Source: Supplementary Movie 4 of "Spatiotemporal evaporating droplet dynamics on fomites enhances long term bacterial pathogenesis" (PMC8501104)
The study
The authors let 0.5 µl droplets carrying Salmonella Typhimurium dry on glass and other surfaces, in several fluids. They study flow in the droplet, where the bacteria end up, and the state of the bacteria afterwards.

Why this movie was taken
It compares dead and live bacteria at the edge of a droplet of saline (0.9 wt%), filmed live at 63x on a Leica SP8 confocal microscope. Left panel, "Dead bacteria": wild-type cells fixed in paraformaldehyde. Right panel, "STM (WT)": live wild-type S. Typhimurium. Red is fluorescence from the bacteria: the strain makes red fluorescent protein, and the methods say propidium iodide was added to dead cells to brighten them, so brightness should not be compared between panels. The droplet edge is not labelled in the frames. Droplets in this study dry in about 3-7 min at 25-28 °C. No clock or scale bar is shown; the frame interval is not stated. The file has 426 frames, only about 27 distinct.

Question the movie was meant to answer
How do individual dead and live bacteria behave near the droplet edge as the droplet dries, and does this differ between the two?

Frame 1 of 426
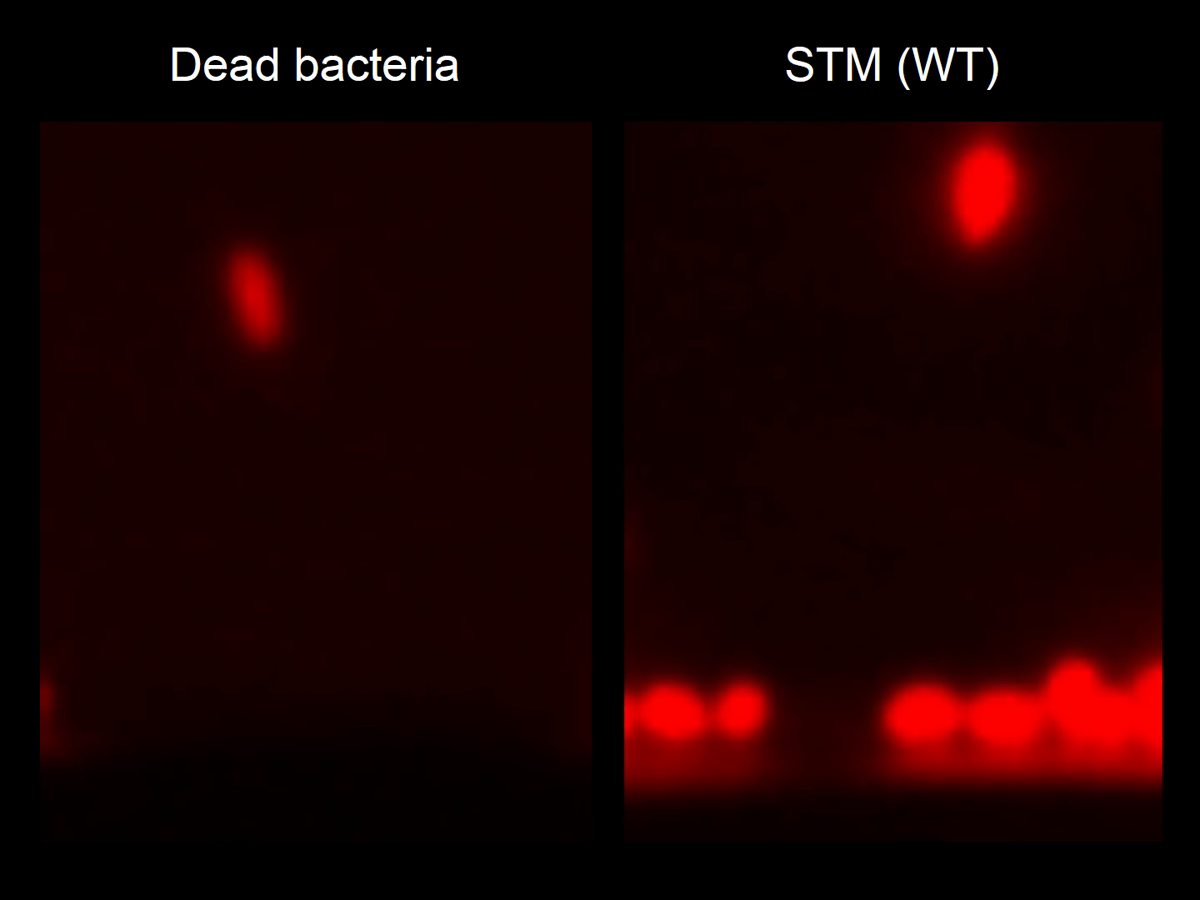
Two populations of the same rod-shaped bacterium sit in thin, drying films of saline, and the comparison asks what a living cell adds to the physics that moves a dead one. In a pinned droplet, water is lost fastest at the rim, and replacement flow from the interior carries suspended particles outward, the "coffee-ring" effect. Paraformaldehyde-fixed cells can only drift, rotate and stick. Live *Salmonella* typically carry flagella all around the body and can swim in runs and tumbles, so they might resist, redirect or add to that transport, while rising salt draws water from them.

The rim is probably where the faint background of the liquid gives way to darkness. Live cells already line it in a single-file row with one gap, beginning to pile up at one end, which suggests that they arrived earlier and are held there by the thinning liquid wedge. Another live cell lies inward, its long axis roughly perpendicular to the rim. Among the dead cells, one rod lies in the interior, also steeply angled to the rim, and part of another shows near the rim at the side of the field. The emptier dead rim may reflect cell number or drying stage, and a single frame cannot show swimming or flow.

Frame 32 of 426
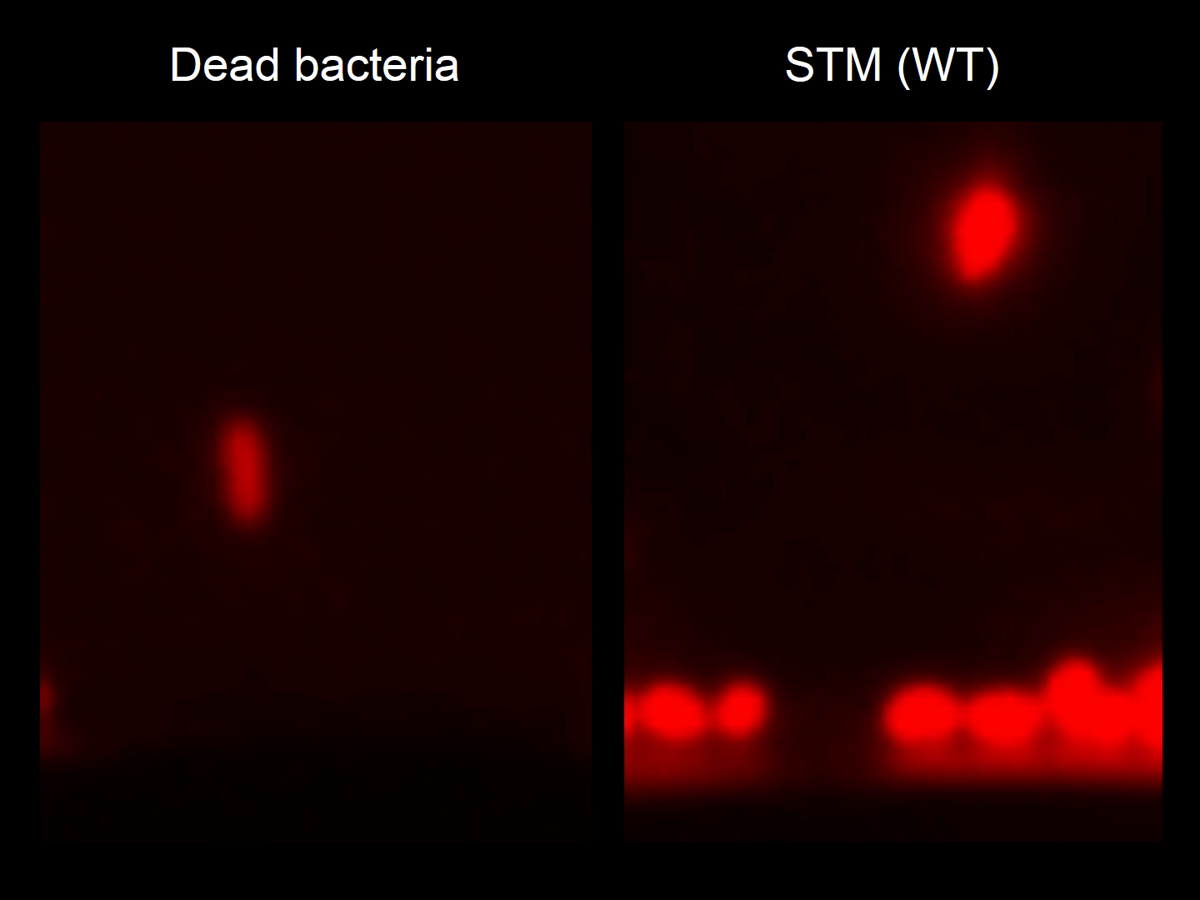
Evaporation-driven flow is probably carrying both free cells outward. The fixed cell, which cannot swim, appears about 1.8 body lengths nearer the presumed rim, so transport there needs no living activity. Only one change of picture separates the two positions, so its path, and even that it is the same rod, are inferred. In the same study's Supplementary Movie 1, live *Salmonella* without the flagellin gene also stream toward the edge. The fixed rod turns slightly too, bringing its long axis closer to perpendicular to the rim. Flow that speeds up toward a drying edge stretches the liquid along its path and tends to align rods that way, though shear near the glass or Brownian rotation could also produce so small a turn.

The live cell goes the same way but covers less than half a body length, nearly keeping its orientation, with no visible turn or tumble. It looks carried rather than actively swimming, but flagella working against the flow cannot be excluded. Its shorter step may equally reflect slower flow, a different depth or drag from the glass, and the panels may not share a time base. The live row stays put, gap included, and so does the dead cell at the side of the rim: lodged cells are held there whether alive or fixed.

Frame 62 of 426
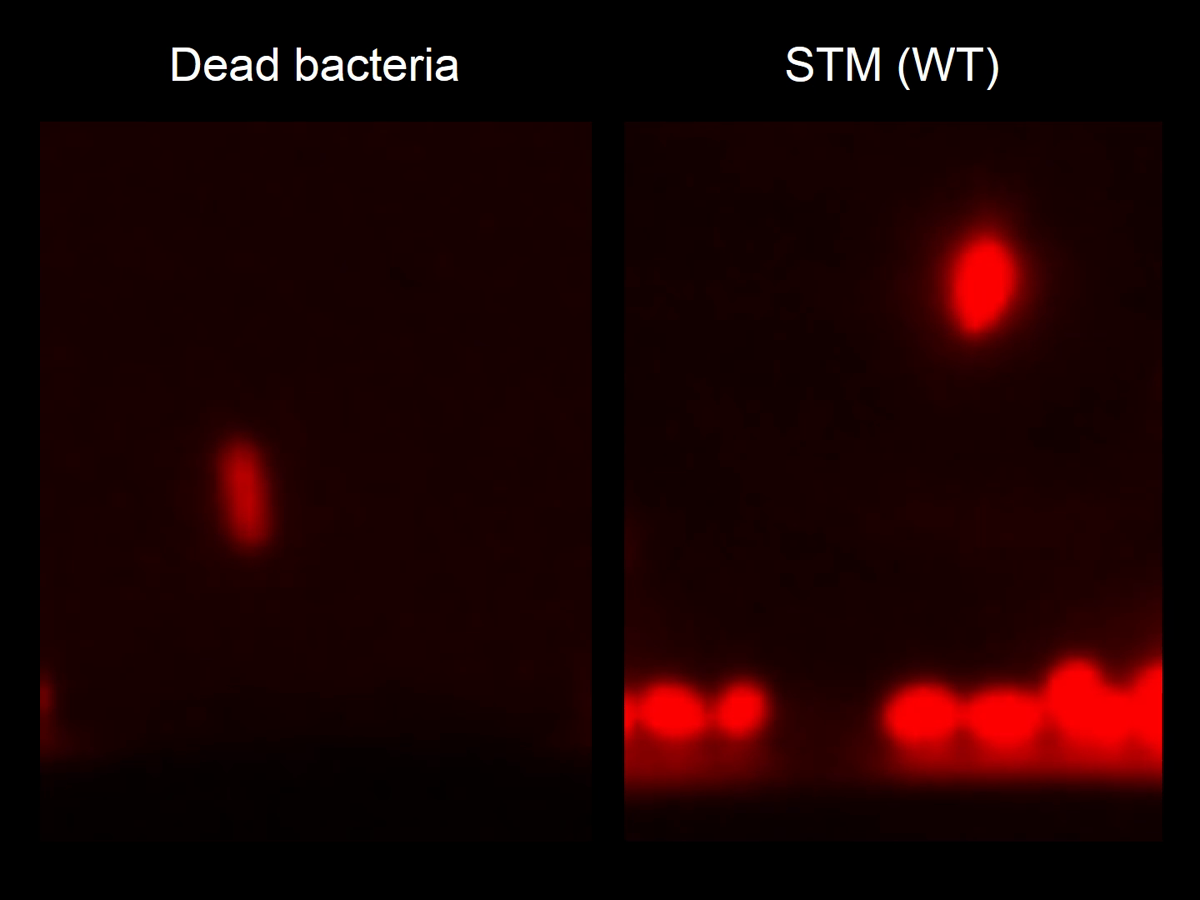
The fixed cell seems to lose speed before it reaches the presumed rim. It advances only about a quarter of a body length, against nearly two over the previous, similar interval, and is still more than a body length short of the rim. If the two steps lasted equally long and show the same rod, something is holding it back, because outward flow in a pinned droplet usually quickens toward the edge: probably drag or intermittent sticking to the glass, or a film now thin enough to press on it. Locally weaker flow could do the same, and the first long step could itself be the exception.

The live cell keeps heading for the rim at a similar pace, about half a body length, still without a clear turn or tumble. It now outpaces the dead cell, which weakens any reading of its earlier shorter step as living resistance to flow. Steady travel along its own axis fits passive carriage, but smooth swimming with the flow would look alike. The row of live cells at the rim does not move, so they remain apparently trapped.

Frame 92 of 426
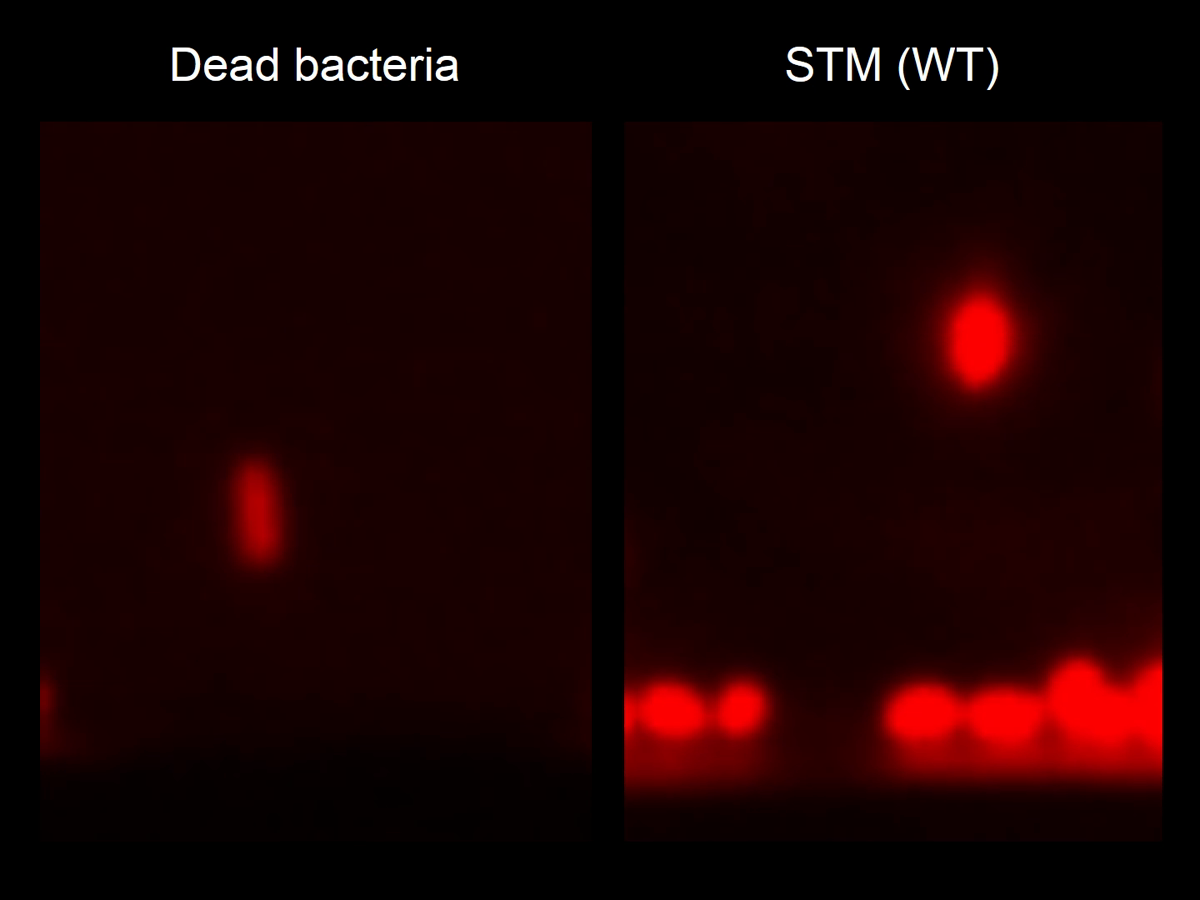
The fixed cell is slowed but not glued down. It creeps about another quarter of a body length, sliding roughly two-thirds as far along the presumed rim as toward it, with little change in angle. A rod stuck by one end would tend to pivot, so this drift of the whole body fits weak outward flow plus Brownian wandering or local flow along the rim, with drag from the nearby glass, better than firm adhesion. Its leading end is still more than one and a half body lengths from the rim.

The live cell holds its pace, again just over half a body length outward, and turns slightly so that its long axis lies closer to perpendicular to the rim. The dead rod made a similar small turn earlier, so alignment by the flow could explain both, though slight steering by flagella would look the same. No run-and-tumble reorientation is apparent. The row of live cells at the rim has not rearranged.

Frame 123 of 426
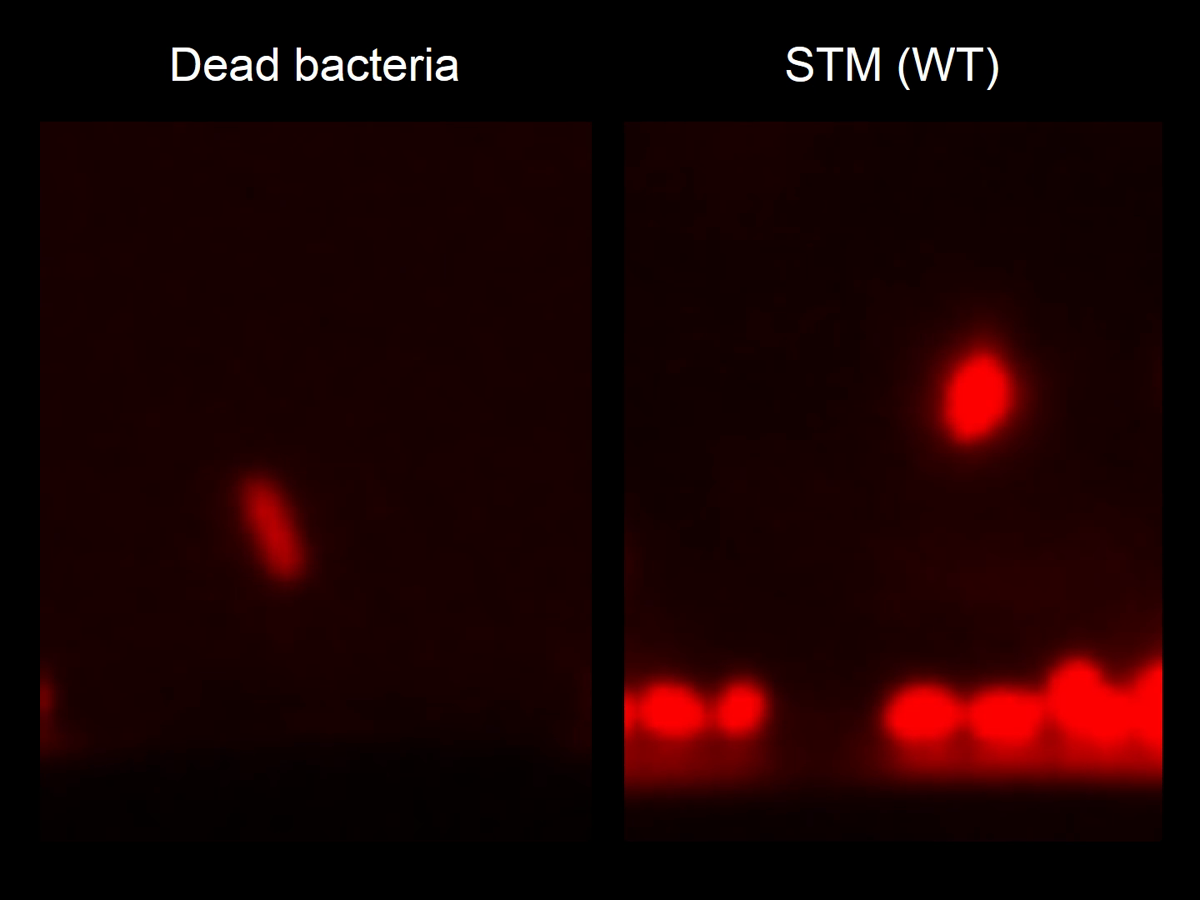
The live cell now looks more like passive cargo, because its heading and its body axis have come apart. It moves another half body length or slightly more almost straight toward the presumed rim, yet its long axis has tilted perhaps 15-20° from that path. A smoothly swimming *Salmonella* normally travels roughly along its axis, so outward flow is probably doing most of the carrying, although weak flagellar thrust could still be hidden within it.

The fixed cell also turns away from perpendicular, tilting the opposite way, while creeping another fifth of a body length diagonally rimward and along the rim. Its rimward end swings most, so that end is not clamped by the film or glued to the glass. Since a dead cell turns by a similar amount, Brownian rotation or local shear could suffice for both. These turns weaken my earlier suggestion that flow was steadily aligning the rods. The live row at the rim remains unchanged.

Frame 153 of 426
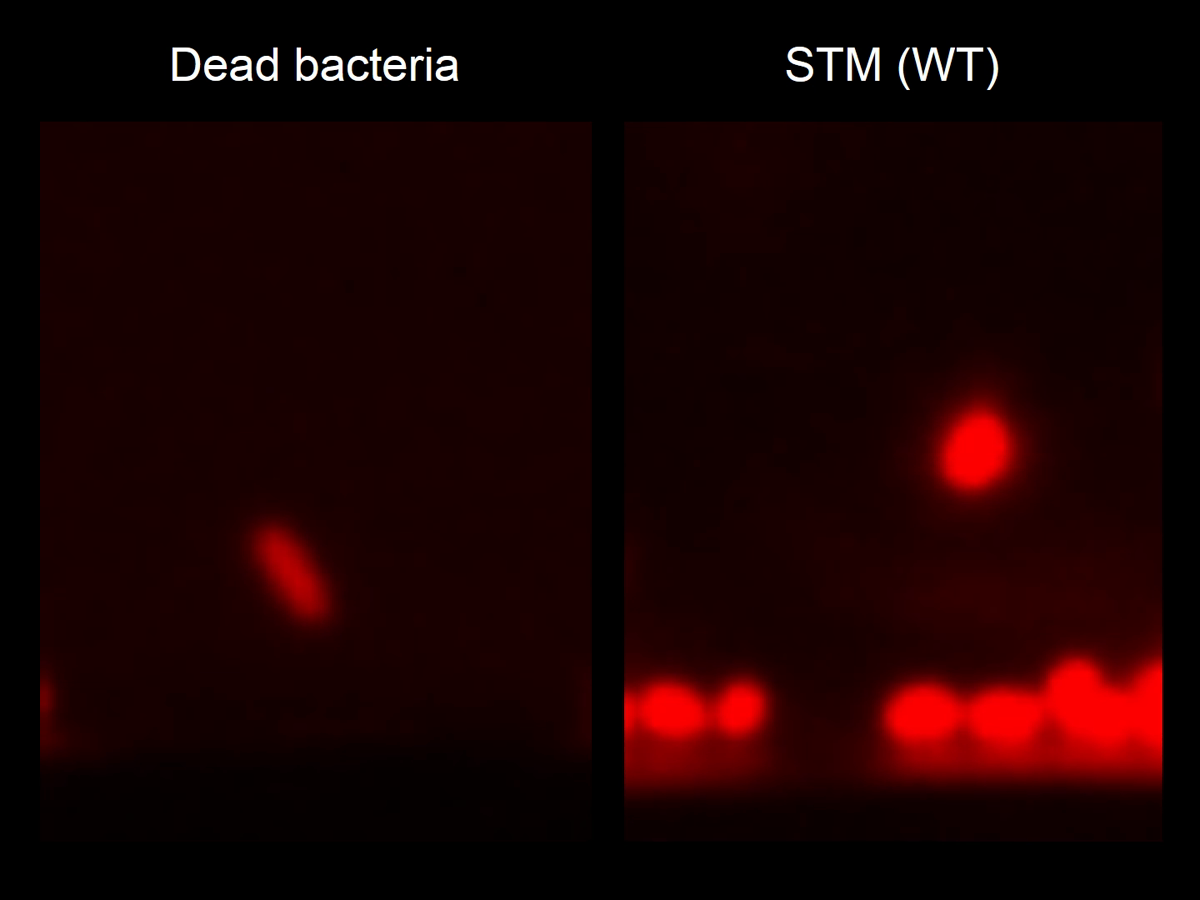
The fixed cell speeds up again, moving a little under half a body length, about twice its previous step, mostly toward the presumed rim. A film pressing steadily harder on it should have kept slowing it, so my earlier suggestion of confinement loses ground to intermittent contact with the glass or fluctuating local flow. The rod tilts roughly another 10° from perpendicular and travels nearly along its own axis. In a live cell that could pass for swimming, but here it needs only flow and the lower drag a rod meets lengthwise.

The live cell again covers just over half a body length, almost straight outward. Its outline is shorter and rounder, so it is probably tipping out of the focal plane; osmotic shrinkage is less likely without narrowing. With both free cells now making similar steps, nothing here requires flagellar thrust. The live row at the rim remains fixed.

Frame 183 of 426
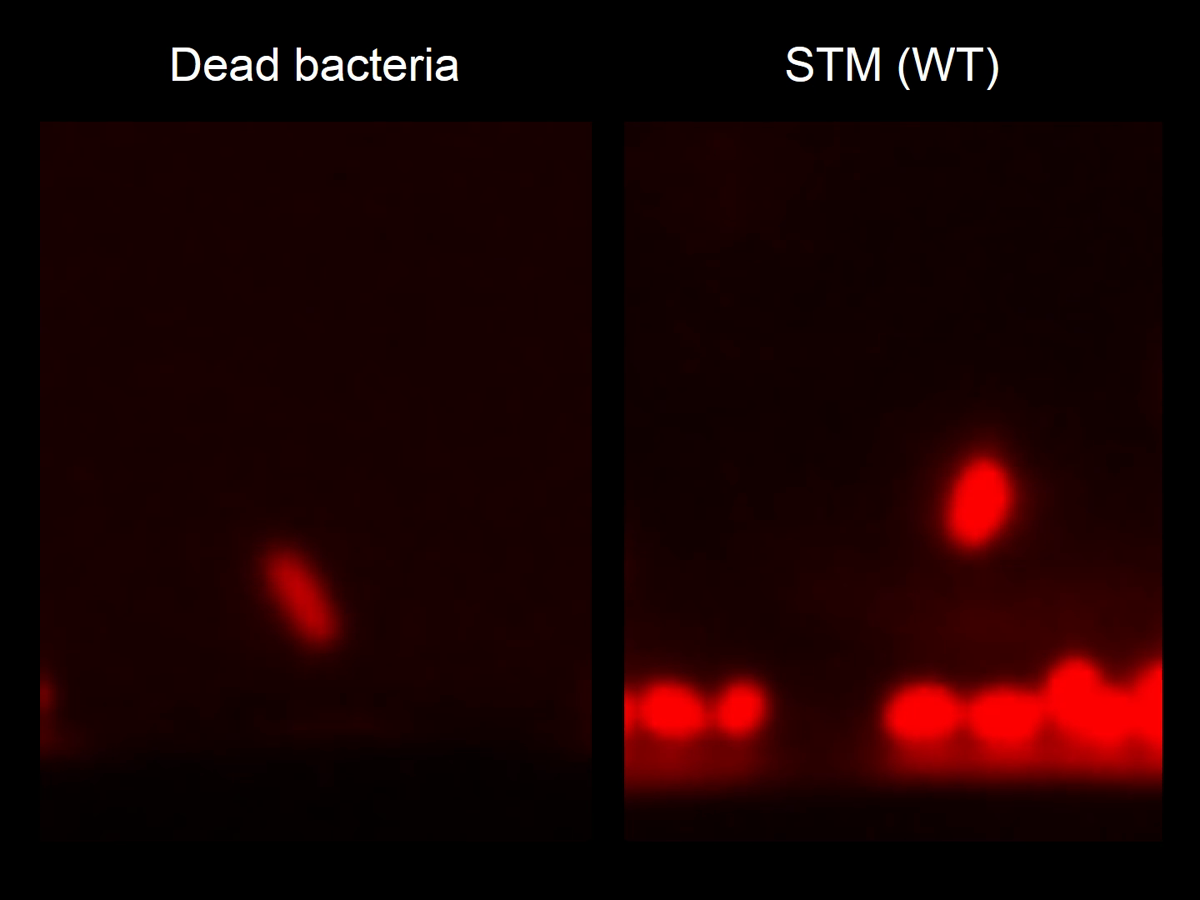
The live cell's rounding has partly reversed, which makes tipping relative to the focal plane the likelier explanation: its outline lengthens again by nearly a tenth, whereas osmotic shortening should persist or deepen as the salt concentrates. So the cell is probably rolling in three dimensions as it travels, with enough liquid around it to do so. The outline is also about a tenth narrower than before and has not regained its first length, so some water loss, dimming or sharper focus may be added to the tilt. It covers another half body length or so, nearly straight outward although its axis is tilted about 15° from that path, as expected of a carried rod. It is heading for an occupied stretch of the row, not the gap, and is still more than a body length away.

The fixed cell drops back to about a quarter of a body length, its angle nearly constant. Alternating slow and faster steps fit intermittent drag from the glass or fluctuating flow better than progressive trapping. The live cells at the rim stay fixed, so the nearest visible contrast is between free and lodged cells, not yet living and dead.

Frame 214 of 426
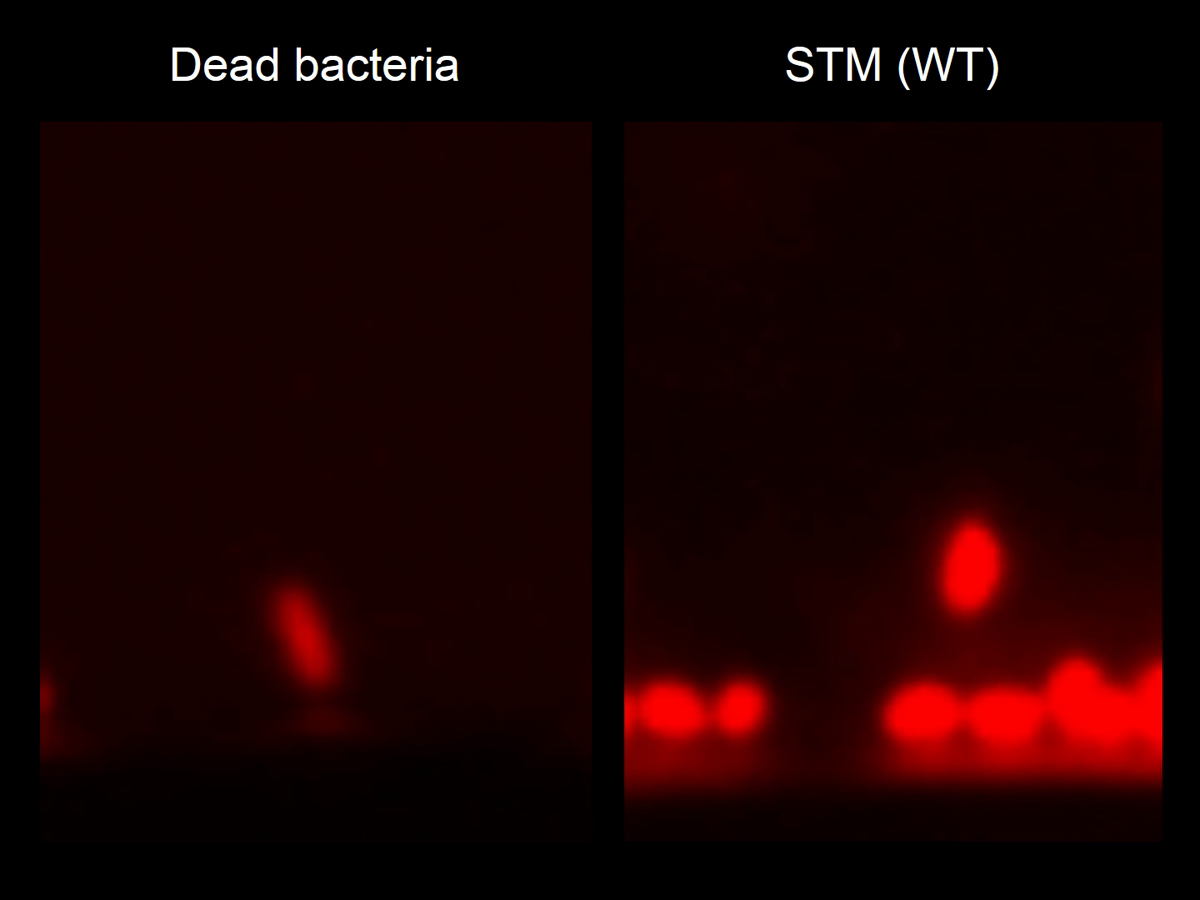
Outward transport now brings both cells close to the presumed rim, and both swing back toward perpendicular by roughly 10°. The dead rod matches the live one, so neither turn requires flagellar steering. Accelerating flow near the rim could be realigning them, but after the opposite turns earlier, Brownian rotation or local shear explains the reversals as easily.

The live cell makes a slightly longer step, about two-thirds of a body length, almost straight outward. Quickening flow toward the edge is probably enough, though added swimming cannot be excluded. It is now less than a body length from the row, heading for the junction between two lodged cells.

The fixed cell advances about a third of a body length, another irregular step, with its leading end about half a body length from the edge. It still turns freely, so neither liquid confinement nor glass contact yet locks it. The lodged live cells have not shifted as the newcomer nears.

